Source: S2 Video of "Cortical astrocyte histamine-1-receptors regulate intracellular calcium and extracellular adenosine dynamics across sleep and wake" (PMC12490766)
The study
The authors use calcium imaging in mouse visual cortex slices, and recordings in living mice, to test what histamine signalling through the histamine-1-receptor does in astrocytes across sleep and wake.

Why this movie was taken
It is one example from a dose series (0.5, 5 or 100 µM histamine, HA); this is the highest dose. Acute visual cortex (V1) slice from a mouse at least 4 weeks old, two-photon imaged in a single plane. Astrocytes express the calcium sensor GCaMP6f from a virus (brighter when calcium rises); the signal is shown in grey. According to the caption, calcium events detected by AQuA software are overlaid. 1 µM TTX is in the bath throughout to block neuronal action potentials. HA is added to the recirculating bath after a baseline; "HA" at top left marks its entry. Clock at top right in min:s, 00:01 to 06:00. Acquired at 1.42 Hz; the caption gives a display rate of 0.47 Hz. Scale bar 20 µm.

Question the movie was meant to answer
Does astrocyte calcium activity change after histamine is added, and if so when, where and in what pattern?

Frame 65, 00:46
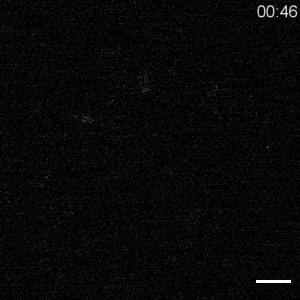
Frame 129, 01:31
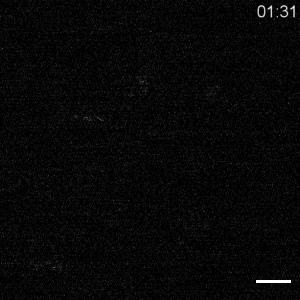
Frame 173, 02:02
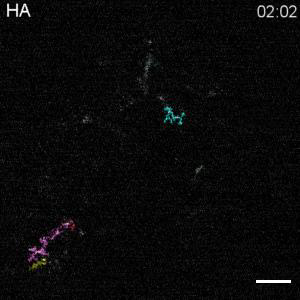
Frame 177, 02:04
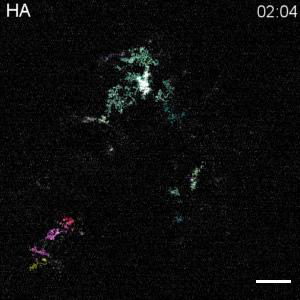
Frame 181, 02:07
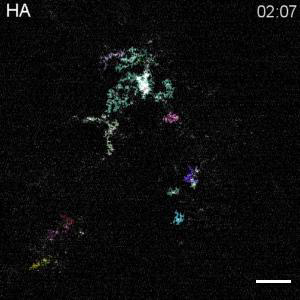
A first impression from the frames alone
The first sites to respond to histamine lie at or beside sites already flickering in baseline. AQuA marks a pre-histamine event at 01:53-01:56 beside the upper patch, and the first branched response near 02:00 begins just beyond it. The outer lower left area, with a faint unmarked patch at 01:23-01:31, is the other early responder. Faint specks also recur near the future tip of the leading strand (about 00:21, 00:31 and 01:12). Baseline activity might therefore predict where H1/IP3 signalling first crosses threshold, through local IP3-receptor density, ER content or resting calcium. The specks are close to noise and the sites are few, so chance or autofluorescence is possible. In-focus processes would also be more detectable at both times.

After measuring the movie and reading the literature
Resting flickers did not predict first histamine responders
One astrocyte process flashed a few seconds before histamine was marked as added and its neighbour was among the first to respond, but in this one field only 2 of the 44 most flickery spots were among the first responders, no more than expected from responding spots in general.

When histamine reaches astrocytes, do the first places to light up reveal themselves beforehand by flickering at rest? The tests that would settle this (raw movies, several slices, a calcium-insensitive marker) could not be run here; the result below is from one field of compressed display data.

The first reader's sightings are mostly real. One process beside the upper cell flashed at frames 161-165, 58 SD above baseline, and the first upper response at frame 171 touches it, sharing 39 of 300 pixels. A faint lower-left patch and specks at the strand tip also exist.

The pattern drawn from them does not hold. The upper site was silent until that single flash, about four seconds before the histamine label. The lower-left flicker lies mostly outside the early response there and came on later; so did the strand tip. A bright flickering patch on the right never responded. Only 2 of the 44 most flickery bins were among the first responders, against 25 of 407 responders overall. Flicker in excess of brightness had no relation to latency (rho +0.05), and the first responders were no more flickery than later ones (AUC 0.51).

Some measurements lean the other way. In the upper field flicker did go with earlier onset (rho -0.20, p 0.004), though not after controlling for brightness and response size. The pixels of the flash itself responded early, and a lower-left inner spot came on with the leaders. Shared focus and labelling would explain this, but that cause is inferred, not tested.

S1, at 0.5 uM, turns out to show the same field (baseline images correlate at 0.82, 0.40 when shifted 5 px). Its bright patches recur, but its flicker maxima barely do (rho 0.17). Its only pre-histamine event is about 10 um from the one in S2, at a site of average S2 latency. In both recordings the sole marked pre-histamine event begins 4-5 s before the label, so it may not be true baseline. In S3, 4 of 7 wild-type cells leaned towards the claim (p 0.47); S4 was uninformative.

Fig 1 and S1 Fig do not analyse this; Figs 2-8 were not opened. Shared spontaneous and evoked hotspots in V1 astrocytes are already published (PMC4632942), and overall baseline event rate did not alter responses to GABA or glutamate elsewhere (PMC11062919). What is left as new is only a null result for histamine onset in one field; a weak effect is not excluded.

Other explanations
(a) Local excitability (IP3-receptor density, ER content, resting calcium) makes resting-active sites cross threshold first (about 15%). For: pink/cyan adjacency, early pink pixels, uncontrolled upper-field correlation; fixed IP3-linked sites known in other cells (PMC5702060, abstract). Against: AUC 0.51, excess variance +0.05, no clear repeat in S1, S3 or S4. The mechanism is untested.

(b) The 01:53 event is not baseline but an early response or a pipetting disturbance just before the label (about 25% for that event; compatible with the main explanation). For: in S1 and S2 the only AQuA-marked pre-HA event starts about 4-5 s before the label (frames 164 vs 171; 161 vs 167) at neighbouring spots. Against: 2 recordings of one field, label precision unknown, and S1's next AQuA event is not until frame 338. Untestable here.

(c) Priming: the pink event speeds its neighbour (about 5%). For: the 5 s gap. Against: the lower left was as early without any such event. Untested.

(d) Noise or steady bright structures explain the specks (about 5% for everything). Likely for some, such as the steady left and right spots seen in both S1 and S2, not for the 58-SD event.

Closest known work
Nearest: PMC4632942 (passages opened), awake mouse V1 astrocytes. Evoked calcium hotspots were often also recruited spontaneously; the two maps correlated in 15 of 37 cells, and spontaneous hotspots persisted in TTX in 14 of 19. Same: V1, spontaneous vs evoked subcellular location. Differs: visual stimulus, map overlap rather than onset latency, many trials.

PMC11062919 (passages opened): cortical astrocytes, AQuA. A higher fraction of propagative baseline events went with LOWER response probability; overall baseline event rate did not alter responses to GABA or glutamate. Differs: uncaging, cell/network level.

PMC5702060 (abstract only): carbachol evokes calcium puffs at immobile sites in HEK cells. PMC11649242 (abstract only): spatial threshold for astrocyte calcium surge.

Left as new: only the histamine case and the onset-latency question, and there the result here is null in one field.

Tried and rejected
First latency map interpolated frame 170, smoothed over time and used an absolute threshold; it favoured the finding (rho -0.20 for maximum, -0.22 for SD, p 0.002). Rejected because it leaks response backward and favours bright bins; its partial correlations were already about -0.03. Redone in a check.

First S3/S4 footprint test appeared to favour the finding (first more pre-active than later in 9 of 13 S3 cells and 10 of 10 informative S4 cells). Rejected: coloured outlines leaked into yellow cells, and events already under way at the label counted as first responses. After removing both, no clear enrichment in WT cells remained, though several cKO cells still leaned for it and were not tested as a group.

S1 low-dose sites vs S2 onset: pixel rho -0.20, p 0.004, but event-level p 0.35-0.38, so not claimed.

Needed but not possible here: raw movies, more slices, a calcium-insensitive marker, exact HA arrival time.

